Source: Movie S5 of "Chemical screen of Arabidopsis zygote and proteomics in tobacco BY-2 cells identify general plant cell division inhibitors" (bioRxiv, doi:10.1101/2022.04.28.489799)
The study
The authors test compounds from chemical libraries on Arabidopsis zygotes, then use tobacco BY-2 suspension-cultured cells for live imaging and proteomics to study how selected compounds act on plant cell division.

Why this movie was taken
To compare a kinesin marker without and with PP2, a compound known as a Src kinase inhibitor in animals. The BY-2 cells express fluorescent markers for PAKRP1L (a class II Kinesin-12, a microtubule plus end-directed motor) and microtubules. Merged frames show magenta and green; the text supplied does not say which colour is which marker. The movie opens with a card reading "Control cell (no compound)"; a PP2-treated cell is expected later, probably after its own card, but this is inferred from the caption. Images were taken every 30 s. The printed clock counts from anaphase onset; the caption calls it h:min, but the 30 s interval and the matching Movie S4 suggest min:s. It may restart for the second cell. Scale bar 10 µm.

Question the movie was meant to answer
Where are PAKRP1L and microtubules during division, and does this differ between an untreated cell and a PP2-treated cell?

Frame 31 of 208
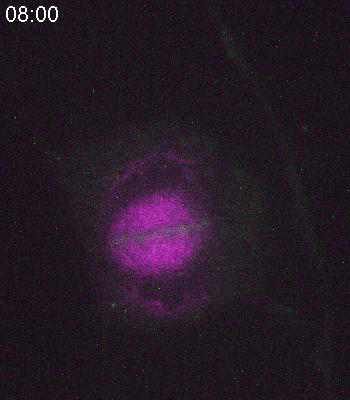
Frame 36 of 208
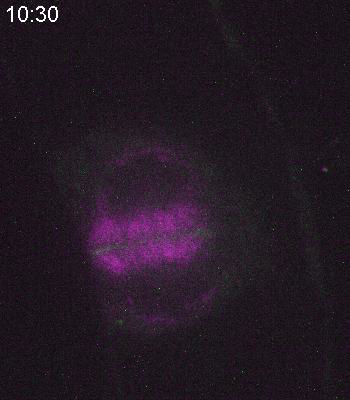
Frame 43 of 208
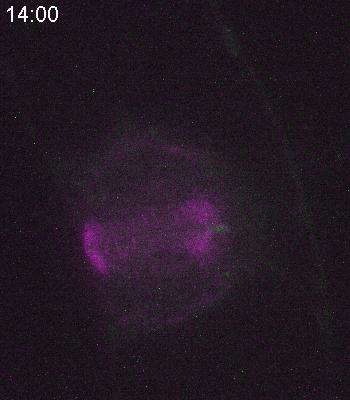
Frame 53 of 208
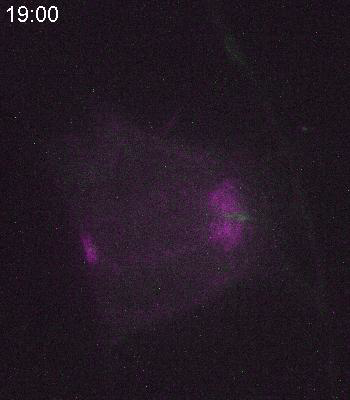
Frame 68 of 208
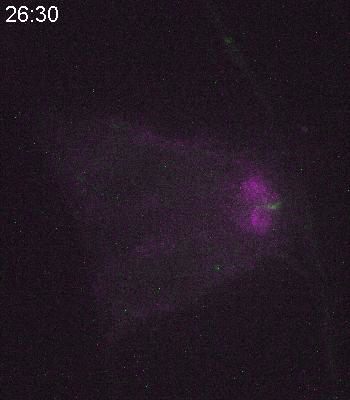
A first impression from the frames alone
PAKRP1L projects beyond the dense microtubule halves, already slightly while the array is a filled barrel. Seen: the PAKRP1L line extends about 1 µm past the barrel's edge at 7:30-8:00 on this side. It extends about 1-2 µm past the dense halves from 13:30 to 31:00. Established: this motor is thought to act at plus ends inside the midzone. Inference: it may mark sparse new plus ends, the growing rim of the cell plate, or a template where incoming microtubules are captured. Because the offset is present before hollowing, it is not only a product of the late, one-sided stage.

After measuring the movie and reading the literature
Division motor lies ahead of dense microtubules
On one side of one dividing tobacco cell, a motor protein extends about 1 to 2 micrometres past the densest microtubules of the growing division machinery, but fainter microtubule signal overlaps its tip, so it cannot be said to run ahead of all microtubules.

Plant cells divide by building a cell plate inside the phragmoplast, two facing microtubule sets that expand outward. Kinesin-12 motors such as PAKRP1L sit in the midzone between them. The first reader saw the motor line extend past the microtubules on the flank that advances last.

First, what is missing: only one untreated PAKRP1L cell was filmed, with no membrane or plus-end marker and no z-stack. Whether real microtubules reach the motor's tip therefore cannot be settled, and my own halo test did not help the claim. The microtubule edge is as broad towards the poles (1.84 and 2.05 µm) as outward (1.97 and 2.00 µm), so faint signal at the tip may be sparse microtubules or out-of-focus light.

What is seen is firm within that cell. On the right flank, the motor's edge lies outside the dense halves in 17 of 17 late frames (median 0.78 µm) and in 9 of 9 barrel frames from 30 to 38 (1.3-2.9 µm). It also passes the midline's own microtubule half-maximum in 14 of 17 and 9 of 9. The channels register within one pixel, by a measure that recovers an imposed shift exactly.

Several measurements limit it. Raised contrast shows microtubule signal overlapping the tip, at about 29% of core, and the 25% midline edge lies beyond the motor in 17 of 17 late frames; in the barrel the motor passes that edge in 3 of 9. Frames 29 and 39 show no right overhang. The left flank leads the halves by at most 0.57 µm and passes midline microtubules in only 2 of 9 frames. The overhang is thus essentially one-sided.

It does not clearly repeat: PAKRP1 in Movie S4 does not pass midline microtubules in the barrel and is too dim later; the moss homologue mostly ends inside the array.

The preprint reports only midzone and expanding-phragmoplast localisation; Figs 3 and 4 measure no offset. The nearest paper opened, PMC13323771, places the paralogue Kin-12A at the outermost leading edge with vesicle-carrying RAB-A2a. What remains new is a tubulin-referenced offset for PAKRP1L in one flank.

I favour, at about 55%, PAKRP1L marking the sparse leading zone of the midzone, a modest case of a known pattern. A motor on microtubule-free plate rim (20%) and a threshold or out-of-focus effect (17%) remain open. Imaging tubulin, FM4-64 and the motor together in z-stacks of several cells would decide.

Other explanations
1. Motor on growing cell-plate rim or vesicles, truly ahead of MTs: about 20%. For: MT tip signal could be halo. Kin-12A accompanies RAB-A2a at the leading edge (PMC13323771). Against: MT signal overlaps the tip; no membrane marker to test it.
2. Display or threshold effect, a sharp motor tip compared with a broad or blurred MT edge, no real spatial offset: about 17%. For: the late lead vanishes at the 25% MT threshold and MT edges are broad in every direction. Against: the right barrel lead is 0.7-2.1 µm even against midline MT half-maximum in 9 of 9 frames, and a sharp MT band in the same cell has a 0.43 µm edge, so lateral blur alone is too small. Tilt or out-of-focus ring light could still produce it.
3. Motor as a template capturing incoming MTs: about 5%. Order of arrival is not tested.
4. Channel misregistration: about 3%. The flank asymmetry alone would suit a rightward shift, but measured shift is 0-1 px with a working positive control.

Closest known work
Nearest: PMC13323771 (opened by passages; EMBO J 2026): Kin-12A is enriched at the outermost leading edge with RAB-A2a, Kin-12F behind it. Same: a close paralogue at the very front. Different: Arabidopsis roots, compared with a membrane marker, not tubulin. Left as new: a measured PAKRP1L-versus-tubulin offset in one BY-2 flank.
PMC6747500 (opened by passages): PAKRP1/PAKRP1L on interdigitating plus ends; MTs polymerise at the leading zone. No offset in the passages seen.
PMC11074315 (opened by passages): MAP65-3 moves from interior to leading edge, with Kinesin-12A behaving similarly in aur1 aur2. No offset seen.
PMC10355833 (opened by passages): MAP65-3 domain of about 2 µm and SAC9 at the leading zone.
PMC4171706 (opened by passages): myosin VIII at the phragmoplast leading edge; different motor.
Murata et al. 2013 on phragmoplast expansion: cited by the source, not found and not read.

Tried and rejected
Earlier claim that both flanks overhang: dropped, because the fixed-axis remeasurement gives a left lead of at most 0.57 µm and mostly none past the midline microtubules. Earlier claim that the broad microtubule taper proves sparse microtubules: dropped, because poleward edges are equally broad. Constant channel shift: rejected. Automatic axis fitting on weak frames failed. S4 late flank too dim to count as a negative.

